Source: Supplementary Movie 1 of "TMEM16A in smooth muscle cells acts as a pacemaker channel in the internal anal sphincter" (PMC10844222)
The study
The authors cut living cross-sectional slices, about 250 µm thick, of the internal anal sphincter (IAS), a ring of smooth muscle, from adult mice. They image calcium and contraction together to study how the muscle's activity and basal tone arise, and use drugs and cell-specific gene knockouts to test which cells and channels are involved.

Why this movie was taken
It is part of the basic description of calcium signals in untreated slices, and shows the slice of Fig. 2. No drug or knockout is mentioned for it; the mouse strain is not stated. The slice is loaded with the calcium indicator Cal-520 and imaged whole by wide-field fluorescence (2× objective, 27 °C). Single panel in false colour: blue is low, and green to yellow is presumably higher calcium signal (no colour bar is shown). The central dark opening is the lumen. Recorded at 11 frames per second; 300 frames, printed clock 00:00 to 00:27 (min:s), played at 33 frames per second. No scale bar.

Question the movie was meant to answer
Where in the slice do calcium signals arise, and how do they behave over space and time?

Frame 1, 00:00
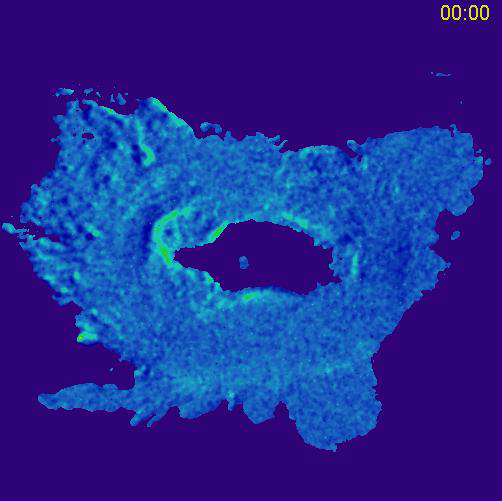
The internal anal sphincter is a ring of smooth muscle that keeps the anal canal closed by holding tone for long periods without needing continuous nerve commands. In this living cross-section the ring should encircle the lumen, with mucosa inside it and connective tissue and outer muscle, probably including striated external sphincter, around it; the calcium signal alone does not mark those borders. From other work, depolarisation of sphincter muscle opens L-type calcium channels, and calcium-calmodulin activates myosin light chain kinase, which basal tone requires [PMC4844698]. Gap junctions can spread depolarisation between muscle cells, and intramuscular interstitial cells of Cajal are candidate pacemakers [PMC7316801]. Cal-520 reports whether calcium rises locally, in travelling waves or all around the ring together, which bears on how brief events sum into tone.

At the start, most of the tissue shows a fairly even, low-to-moderate signal, with no ring-wide calcium rise evident. Higher signal is confined to short arcs beside the lumen, strongest at one end of it, a few outer patches, and a faint band along the outer wall on one long side, which may be muscle beginning to fire. The luminal arcs could be active cells, but mucosal dye loading or slight tissue movement, suggested by adjacent dark bands, could also produce them. One frame cannot separate resting calcium from an event in progress.

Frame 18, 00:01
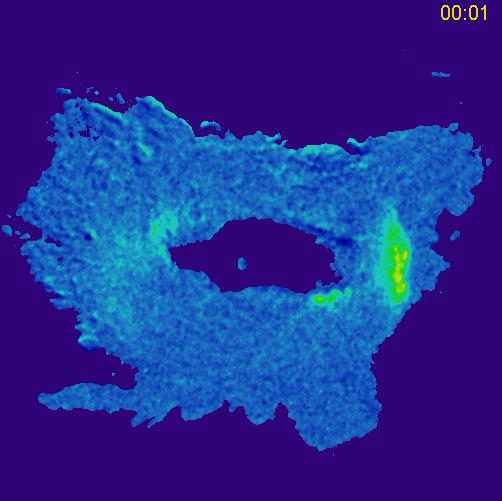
Separate segments of the muscle ring are firing one after another, each with its own brief calcium rise. A long arc in the outer wall on one side of the lumen came up almost together along its length, peaked at roughly 0.6 s and was nearly gone by the current frame, its signal growing fainter and spreading toward the lumen. As it faded, a small group of cells beside the lumen became active, then a bundle past the lumen's end, which began as a thin outer strip and broadened inward. A fainter, diffuse rise has started at the opposite end.

Arcs that follow the ring suggest circular muscle bundles excited as units, probably by depolarisation spreading through gap junctions and opening L-type channels; pacemaker cells could trigger them, but this dye cannot tell. Staggered firing could let brief events sum into steady tone.

The lumen widens by about a tenth in area over this interval while the first frame's luminal arcs largely fade. The muscle was therefore probably relaxing from an earlier contraction, and those arcs were an ending event, displaced tissue or both rather than fixed dye loading.

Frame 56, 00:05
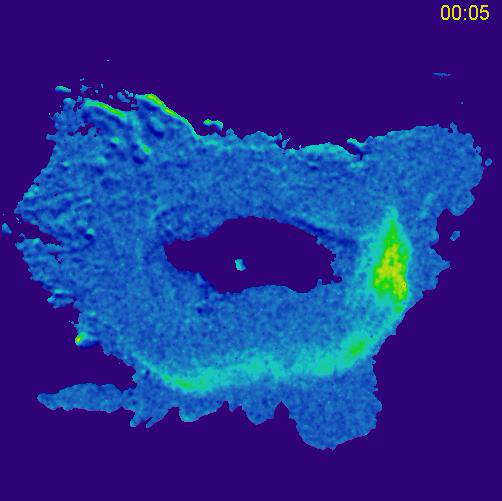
Calcium excitation crosses the wall from the outer muscle inward, then the outer muscle fires again. The bundle past the lumen's end passed its activity toward the lumen within about a second, by which time cells along part of the luminal edge and at the opposite end were also active. At about 2.6 s a narrow luminal strip was strongest, while a long arc in the outer wall lit up beside it. The arc faded first and the strip lingered about a second longer.

Contraction follows this cluster of firings: the lumen narrows by about 12% until near 3.1 s, as activated myosin light chain kinase would cause. Most of the ring is then quiet by 4.5 s, and the lumen reopens by about a fifth, so a pause of a second or so is enough for tone to fall. A thin outer strip then restarted the end bundle, and it is now active together with the long arc. The arc, the one that fired at 0.6 s, repeats at intervals of 2.0 and then 2.6 s; the end bundle repeats after about 3.4 s. This suggests regional pacemaking with variable coupling, probably through gap junctions. Paired bright and dark outer edges more likely reflect contraction-driven movement than calcium.

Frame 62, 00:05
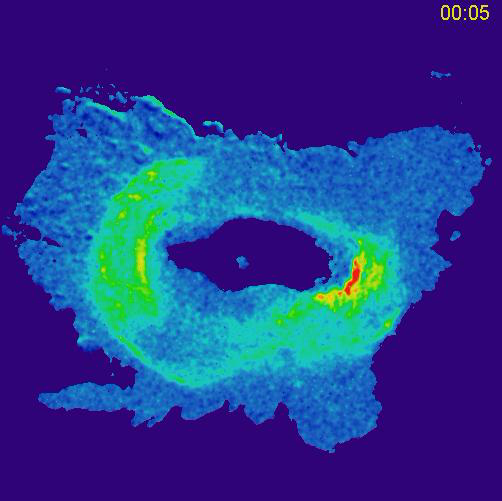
Calcium excitation has recruited most of the muscle ring in about half a second. The end bundle and the long arc first strengthened together in the outer wall; the arc's outer rise then faded as activity moved inward, leaving the end bundle's luminal side strongest.

The opposite end behaves differently: a thin strip near the lumen rose gradually over about 0.4 s, with a faint diffuse rise outside it, before a broad crescent through the wall brightened within one frame, roughly 90 ms. Such a fast step over this distance fits an action potential spreading through gap junctions and opening L-type channels better than calcium diffusing between cells. The slow strip could be a pacemaker depolarisation reaching threshold, or cells driven by it. A thin outer tail of the arc had already reached this end's flank, so spread from the arc could also have supplied the trigger. The outer-to-inner order noted earlier is therefore not a rule for the whole ring.

The wall on one long side of the lumen stays largely quiet, so coupling is still incomplete. The lumen has already narrowed by about a tenth, most clearly at the end bundle, the first region to fire, so contraction begins within a few tenths of a second of the calcium rise.

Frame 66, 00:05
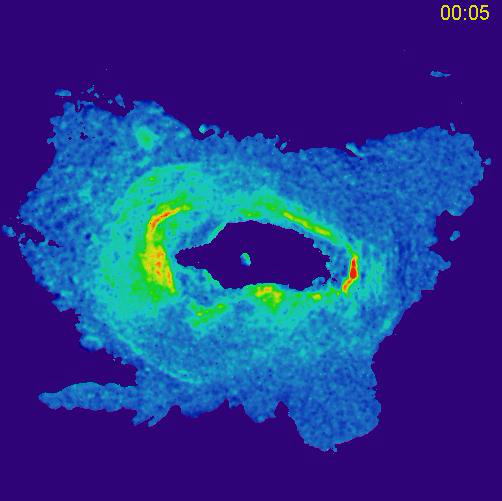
Calcium excitation is now concentrating in cells near the lumen as the outer wall recovers, and it links into a patchy ring in about 0.4 s. The opposite end's outer crescent and the long arc both dim, while strips beside the lumen hold or strengthen. One strip lengthens along the ring over several frames, far more slowly than the crescent's sudden rise, so stepwise recruitment of neighbouring cells through imperfect coupling is likely.

The long side I called quiet has joined in, but mainly as a thin luminal strip, so full-thickness firing is not required. Inner cells may be reached later, have longer action potentials, or release more stored calcium; interstitial cells there could contribute, but the dye cannot identify them.

The whole ring is now contracting: both ends draw inward and the lumen loses a further sixth of its area in 0.4 s, leaving it about a quarter smaller than before the event. Narrowing while outer calcium already falls fits contraction lagging calcium through myosin phosphorylation. Movement and tissue bunching may account for part of the strip's inward shift and brightness. The isolated outer patch could be active cells or moving tissue.

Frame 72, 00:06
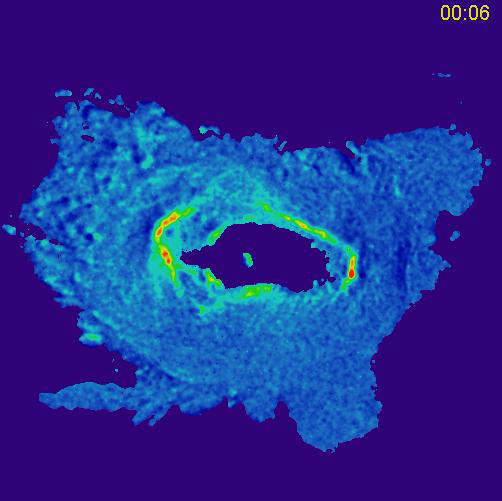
Muscle cells through most of the wall are now clearing calcium, ending the near-ring-wide event. The broad signal around the lumen's pointed end fades largely within about 0.3 s and is close to resting level by 0.5 s, probably because repolarisation closes L-type channels while pumps return calcium to stores and extrude it. The fading is staggered: the wide end's outer wall was already dim, and the pointed end recovers last.

Contraction reaches its peak only now. The lumen is about 29% smaller in area than before the event, roughly half a second after calcium averaged over the wall was highest, and the outer tissue becomes mottled as it is pulled. Phosphorylated myosin would keep pulling in this way after calcium falls.

Thin luminal strips dim more slowly than the outer wall, while dark bands appear or deepen outside both ends. Prolonged calcium in inner cells remains possible, but a bright tissue border displaced by contraction would give the same pairing, particularly if the display is baseline-corrected. I therefore leaned too far toward stepwise cell recruitment for the lengthening strip; movement may explain much of it.

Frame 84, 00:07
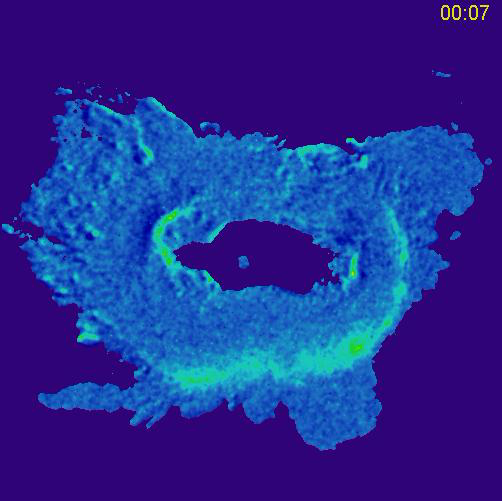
The outer muscle starts a new calcium cycle about a second after the ring-wide event fades. The long arc rises again from about 7.3 s, roughly 2.5 s after its previous onset and within its earlier range. It is faint along its length at first, then strongest at two separate places before the stretch between them fills in, so it is probably not one wave from a single site. A local pacemaker network, or muscle cells of similar excitability coupled by gap junctions, would do this. Within the last 0.2 s a thin outer strip continues around the wide end, where the end bundle is also nearly due. The arc may have triggered it, or two rhythms may have coincided.

The inner wall has not joined, again an outer-first start. The ring is relaxing meanwhile: the lumen regains about a fifth of its area as both ends move outward, presumably as myosin is dephosphorylated, but it stays clearly smaller than before the ring-wide event when the next calcium rise begins. Some contraction therefore carries over between events, as summation into tone requires. The luminal strips dim slowly over the same time; falling calcium and tissue returning to position would both do this, and a loose fragment in the lumen losing its bright-dark edge favours some contribution from movement.

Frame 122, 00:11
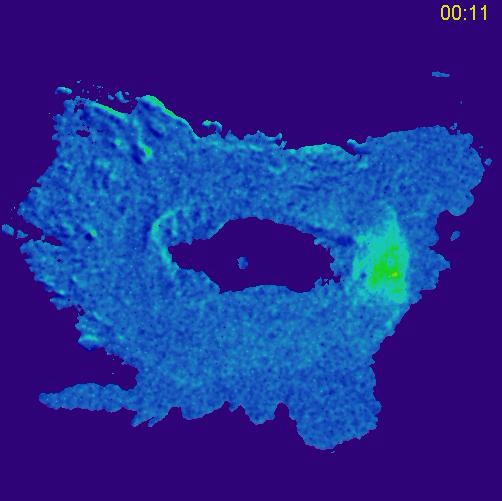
The muscle ring has run one staggered cycle and is partway through another, with the long arc leading both times. In the first, the arc's outer rise spread to both flanks, the end bundle fired through the wall by about 8.2 s, and about 0.6 s later activity lay around the pointed end and along the luminal edge of the formerly quiet side. The arc restarted faintly by 9.8 s, peaked at 10.2 s, and has now faded while the end bundle fires alone, mainly in its outer wall; the pointed end has not followed.

The arc keeps its own interval of about 2.5 s, but the bundle's delay behind it has grown from about 0.2 to 0.6 s. A fixed coupling delay would repeat, so two independently paced segments, with the bundle slower, explain this better; gap junctions may still let one nudge the other.

The bundle's luminal strip stayed intense at 8.8 s after its outer wall cleared, then dimmed. Its brightening as the bundle fired suggests real calcium in inner cells, though contraction may exaggerate it. The lumen narrowed by about 10% after the first cycle, with the tip pulled in, then widened past its starting size between firings, so each cluster of events adds a small, temporary contraction.

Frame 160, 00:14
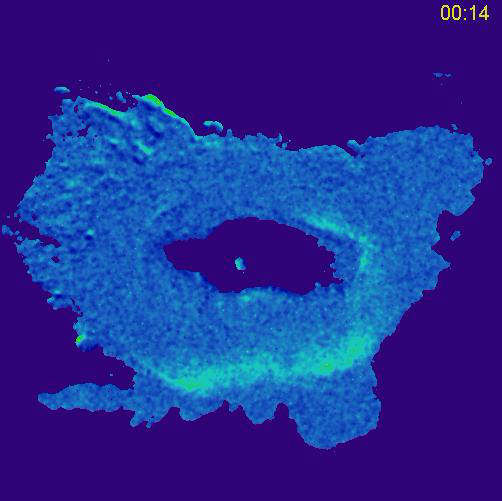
Muscle segments keep firing in turn, and excitation crosses the wall far more slowly than it runs along it. The end bundle cleared by about 11.6 s as the pointed end, which I had said did not follow, began a diffuse rise that became a strong strip. The long arc then came up along its outer wall by 12.3 s, filled most of the wall's thickness by 12.8 s and survived only beside the lumen at 13.4 s. Probably cells couple better along bundles than between them. The luminal edge moved little, the opening narrowing by only about 5%, which strengthens the case for real, later calcium in inner cells.

The end bundle restarted as a thin outer strip on its side away from the arc and peaked about 1.2 s after the arc, twice its previous delay. This steady slip favours a bundle with its own slower pacemaker over direct triggering by the arc. Its activity has now moved inward and around the quiet side's luminal edge, while the arc refires after about 2.3 s.

With the segments out of step, the ring relaxes most: the lumen reaches its widest by about 14.2 s. Mottling outside the pointed end faded soon after that end's own firing and the arc's, then returned as the lumen widened, so it follows tissue position rather than calcium.

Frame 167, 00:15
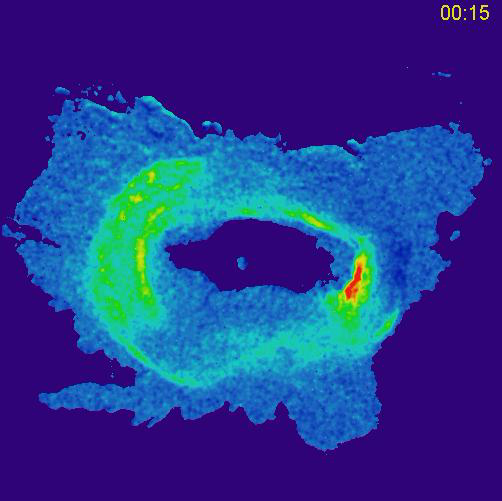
Calcium excitation has again recruited most of the ring, about 10 s after the first such event. The long arc peaked, then dimmed as its flank extended inward along the end bundle's luminal side, where it joined the strip from the quiet side and grew intense. The bundle's outer wall, which had fired about a second earlier, stayed dark, so inner cells there were probably recruited sideways rather than from their own outer wall. Meanwhile a thin tail of the arc lengthened toward the pointed end, and the quiet side's luminal strip extended toward it too.

The pointed end repeated its earlier two-step pattern: a luminal strip strengthened over about 0.5 s with a diffuse rise outside it, then a broad crescent brightened in 0.2 s or less. This repeat favours slow depolarisation to threshold followed by an action potential spreading through gap junctions. Two active neighbours were approaching, so whether they or a local pacemaker triggered it is unclear. Differently paced segments drifting into phase could explain why ring-wide events are occasional.

The lumen narrows by almost a tenth and the tip begins to move in, the early contraction. Dark tissue outside the bundle's strip could be displaced tissue or outer muscle whose calcium has just recovered.

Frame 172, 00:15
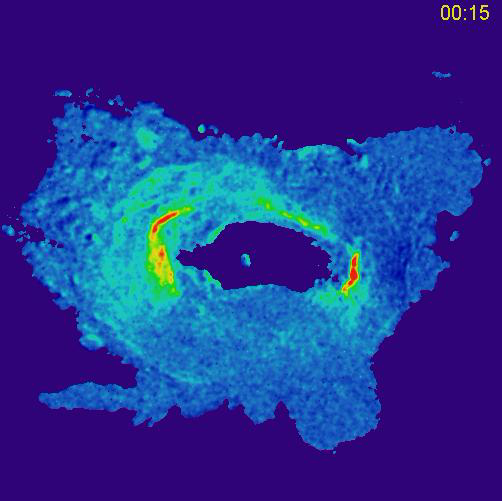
The pointed end has gone from excitation to contraction within about half a second. Its crescent of calcium fades from the outer wall while the inner strip brightens, and the lumen's tip, inner strip and outer tissue all move inward, most clearly from about 0.2 s on. The whole lumen loses about 15% of its area over this interval, so the contraction is shared around the ring. That delay fits calmodulin activating myosin light chain kinase before cross-bridges pull.

The strip travels roughly twice as far as the tip and makes part of the move in one quick step. Contraction probably shifts and packs bright cells, but movement alone does not account for it; activity also passes to, or lasts longer in, cells nearer the lumen. Outer mottling returns with this pull, as expected of tissue displaced by contraction.

At first the crescent also spread faintly into the quiet side's outer wall, as expected of weakening gap-junctional spread. The long arc is nearly back to rest, and the end bundle's strip is narrowing but persists. The ring-wide event is therefore breaking up outer wall first, as it did before.

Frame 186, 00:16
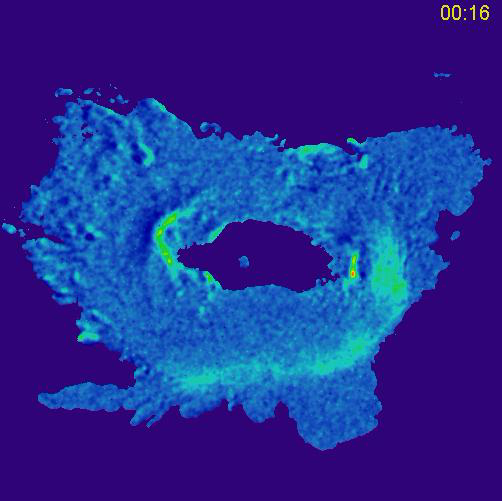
Calcium excitation ends at the pointed end while the wide end begins another cycle, this time with the end bundle leading. The bundle restarts at about 16.0 s as a thin outer strip, again on its side away from the long arc, lengthens toward the arc over about 0.4 s, then broadens inward. The arc follows at roughly 16.7 s, about 2.4 s after its last onset. So the arc is not a fixed leader, as its earlier order suggested; segments with different periods exchange the lead as their phases slip.

The arc rises faintly along most of its length, then strengthens near the bundle and at its far end. Gap-junctional input from the bundle could have helped, but the normal interval fits the arc's own pacemaking.

The bundle's luminal strip still glows while its outer wall refires, so the inner wall need not reset first. At the pointed end, diffuse calcium clears in about 0.5 s, yet the lumen keeps narrowing until about 16.0 s, to roughly 27% below its pre-event size, and has reopened only partly by now. The tip stays largely drawn in and a dark band deepens outside the dimming strip, consistent with contraction outlasting calcium.

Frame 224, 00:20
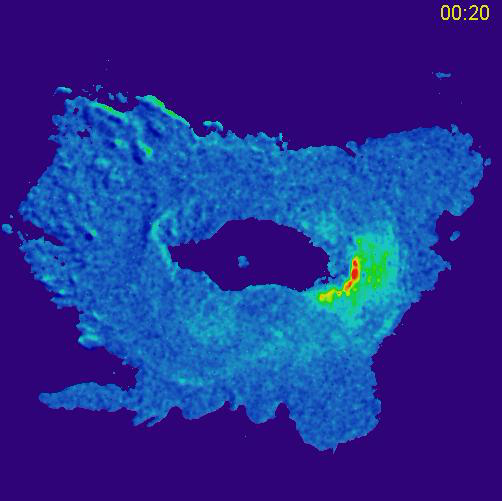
The ring has run one staggered circuit without a ring-wide event and started another. The long arc and end bundle, already firing, merged into one band by 17.5 s and broadened inward. As that band cleared, the pointed end rose diffusely from about 17.8 s, first on the arc's side, peaking near 18.2 s, and by 18.6 s activity lay along the quiet side's luminal edge. Gap-junctional spread could set this order, but the pointed end fired about 3 s after its last event, so its own pacing also fits. It fired too late to overlap the others fully, consistent with ring-wide events needing aligned phases.

The arc restarted faintly at 19.2 s while the bundle was still dark, so the lead has switched back. By 19.8 s both outer walls were strong; now they fade as the bundle's inner strip peaks and extends along the luminal edge toward the arc. The nearby lumen draws in only slightly, favouring later calcium in inner cells.

The lumen reopens only slowly, staying 13-20% below its widest area throughout, so repeated segmental firing probably interrupts relaxation and holds partial tone. The pointed tip has moved outward and its strip has dimmed, probably as that segment relaxes.

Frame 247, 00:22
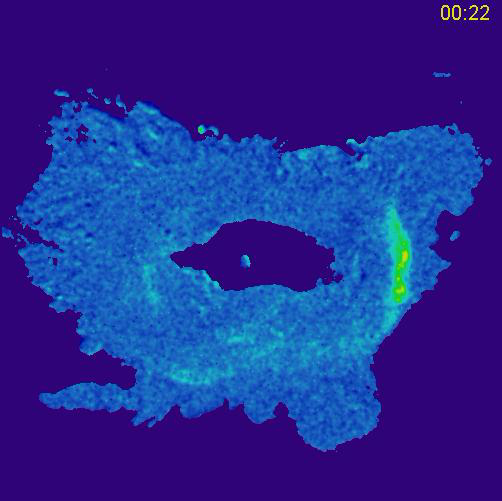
Excitation travels around the ring this time from the pointed end, through the long arc, to the end bundle. The pointed end starts on the quiet side of its tip at about 21 s, as the bundle's inner strip fades and a brief inner patch on the arc's side dies away. It fills diffusely through the wall by 21.4 s and condenses into an inner strip by 21.7 s. The arc is then firing, strongest toward the pointed end; by 22.1 s its strength has moved toward the bundle, whose outer wall fires as the arc clears. Gap-junctional spread could explain this order, but each segment also keeps roughly its own interval, 2.9-3.5 s at the pointed end over its last few firings and 2.3-2.5 s in the arc, so weakly coupled pacemakers probably exchange the lead.

The tip barely moves while its strip forms, so prolonged inner-cell calcium deserves more weight here than tissue packing. The lumen widens until the pointed end fires, then loses about 7% of its area by 22.3 s, a small contraction matching this single-file firing. The outer mottling vanishes within about 0.4 s as the arc fires, more likely mechanical pull than calcium.

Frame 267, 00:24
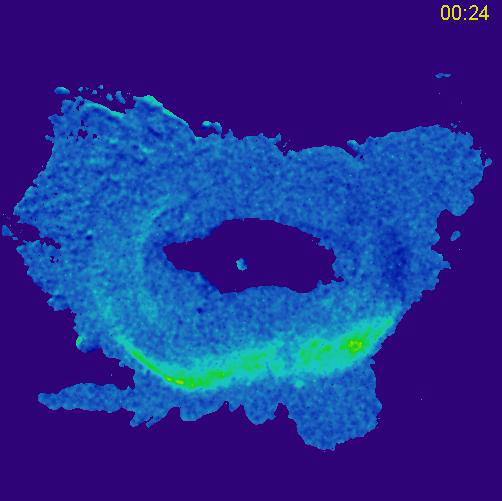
The whole ring falls silent, then two segments restart nearly together. The end bundle peaks at about 22.6 s and clears within roughly 0.6 s, this time without a lingering inner strip, so prolonged inner-cell calcium is not obligatory. After a gap near half a second, the long arc rises along its length by 24.0 s, strongest toward both ends, and fills much of the wall by 24.3 s while the pointed end begins a diffuse rise. Both hold their usual intervals, about 2.4 and 3.4 s, so segmental pacing explains this, though coupling may help. The bundle stays silent, as its interval near 3 s has not yet run.

The lumen widens by about 14% and the pointed tip shifts outward, as expected when calcium falls and myosin is dephosphorylated; tone therefore decays within seconds once firing thins out. Tissue looks strikingly uniform in the pause, probably because the display is referenced to these frames. The mottling therefore marks displacement from that position, inward or outward, rather than a particular contraction; the bundle's dark patch may simply be calcium below its not-fully-recovered reference.

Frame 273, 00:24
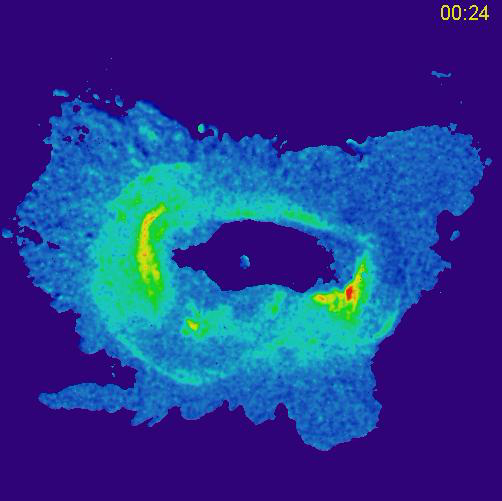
Calcium excitation links most of the ring for a third time, again about 9.5 s after the last such event. Between these events the arc fires four cycles and the pointed end three, intervals near 2.4 and 3.2 s that realign at just this spacing, supporting drifting phases over a single master pacemaker.

The pointed end repeats its two-step firing: an inner strip climbs for about 0.3 s, then the crescent fills most of the wall within about 0.2 s. The strip is already strong while the tip has hardly moved, so its early rise is real calcium in inner cells. The tip's main inward pull comes from the crescent onward, with outer mottling returning, so packing fits only the strip's later brightening and shift. The lumen has lost about an eighth of its area already.

Meanwhile the arc clears outside and brightens inside, most intensely where it meets the end bundle. Activity continues along the bundle's luminal edge although its outer wall stays dim, so inner cells probably can be recruited sideways through gap junctions. The quiet side again joins mainly as a luminal strip.

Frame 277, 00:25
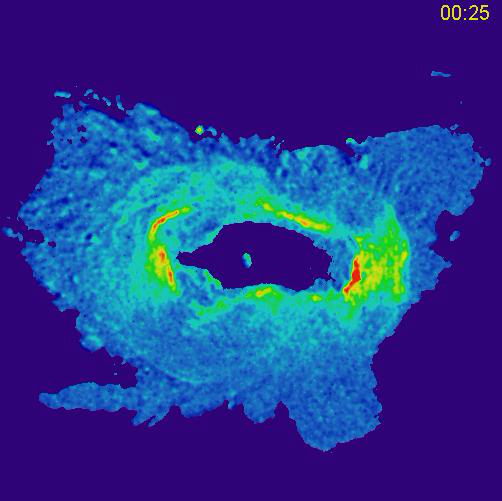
The end bundle has now fired through its full wall, completing the ring-wide event about 2.5 s after its last peak. Its inner strip lengthens toward the quiet side first. A thin outer strip then appears, continuous with one at the arc's edge, and the wall between the two fills within about 0.2 s. The strip beside the lumen hardly shifts while this happens, so the rise is calcium rather than tissue packing. Spread from the arc through gap junctions, along both inner and outer bundles, would fit; the bundle reaching its own threshold would too. The dim outer wall in my last note was therefore a delay, not lasting independence of the inner cells.

The whole lumen is contracting at the same time, now about 23% smaller in area than before the event. The pointed end is ahead: its outer calcium fades as the tip and inner strip move inward and mottling returns, so packing probably adds to the strip's brightness. The quiet side strengthens along its luminal strip, with only a faint rise farther out, while the arc's activity retreats to the luminal edge.

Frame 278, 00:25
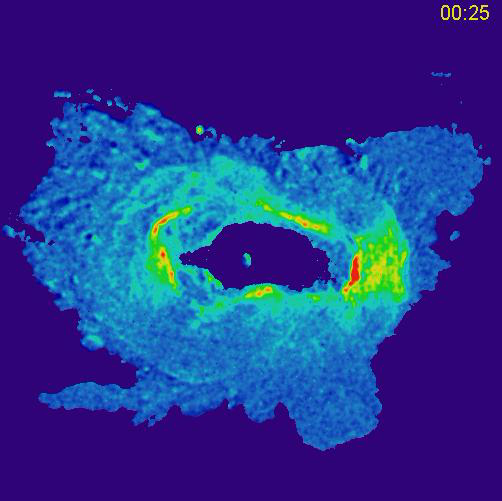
The ring is passing from excitation to contraction one segment at a time, with little new recruitment over this very short interval. The end bundle's calcium stays high through its full wall and becomes more even between the outer edge and the intense inner strip, so it is near its peak. The lumen narrows slightly further, to about a quarter less area than before the event; calmodulin-activated myosin light chain kinase is therefore already driving cross-bridges around the ring, and the late-firing bundle is adding to a contraction well under way.

The pointed end is a step ahead. Its tip edges inward, outer calcium around the strip thins, and mottling deepens outside, as expected if L-type channels have closed while myosin still pulls. The inner strip keeps most of its intensity, so inner cells probably still hold calcium, with tissue packing possibly adding to it. The long arc survives mainly as short luminal patches, one holding while its neighbour dims, and the quiet side's luminal strip hardly changes. Inner-wall calcium therefore still links the segments, although they are at different stages of recovery.

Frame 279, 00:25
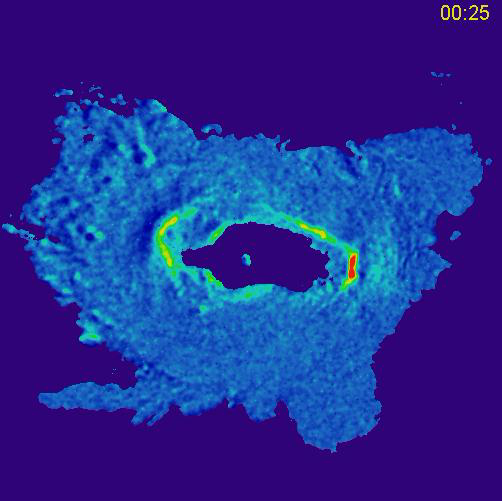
The ring-wide event is ending, with the outer wall clear of calcium and a thin inner rim still active. The recording appears to skip here: every segment drops at once between two neighbouring frames, including the end bundle, which was at its peak. Matching this state to the two earlier ring-wide events suggests roughly 0.6-0.7 s is missing, so the speed of recovery cannot be read from this step. The fall itself probably reflects repolarisation closing L-type channels while pumps return calcium to stores and extrude it.

The rim that remains resembles the late stage of both earlier events. The end bundle's inner strip is still intense and lies slightly nearer the lumen, so inner cells there probably hold calcium longer than the outer wall.

The pointed end looks more mechanical. Its strip is thinner, dimmer and farther inward with the tip, while a dark band lies outside and the outer tissue is patchier, as expected if phosphorylated myosin keeps pulling after calcium falls; the lumen is near its smallest, about 27% below its pre-event area. New short bright edges near the tip could be mucosa displaced by that pull.

The long arc's luminal patches have largely faded and it has not visibly restarted. The quiet side's strip has dimmed toward the pointed end and survives beside the bundle, the last region to fire.

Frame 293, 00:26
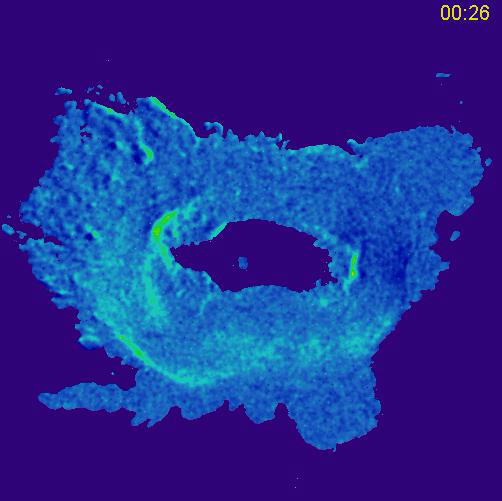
The muscle ring is starting a new staggered cycle from the long arc while the end bundle recovers. The arc's outer wall rises at about 25.8 s at two places, one toward each flank, fills between them and peaks near 26.2 s, again suggesting several pacing sites. As it dims and broadens inward, a thin outer tail lengthens toward the pointed end, which then begins a diffuse rise on the arc's side, with a new inner strip.

The clock puts the arc only about 1.9 s and the pointed end about 2.2 s after their last onsets, but the apparent skip at the end of the ring-wide event makes these too short. Adding the 0.6-0.7 s probably missing gives about 2.5 and 2.8 s, close to each segment's usual pace. The rise behind the approaching tail therefore fits either the pointed end's own pacing or gap-junctional recruitment by the arc. The bundle, which fired last, stays dark beside the active arc, consistent with refractoriness.

The bundle's inner strip takes over a second to fade and the quiet side's clears, so inner-wall calcium is prolonged but temporary. The lumen reopens by about a fifth and the pointed tip moves outward as new calcium appears, probably late relaxation from the ring-wide contraction.

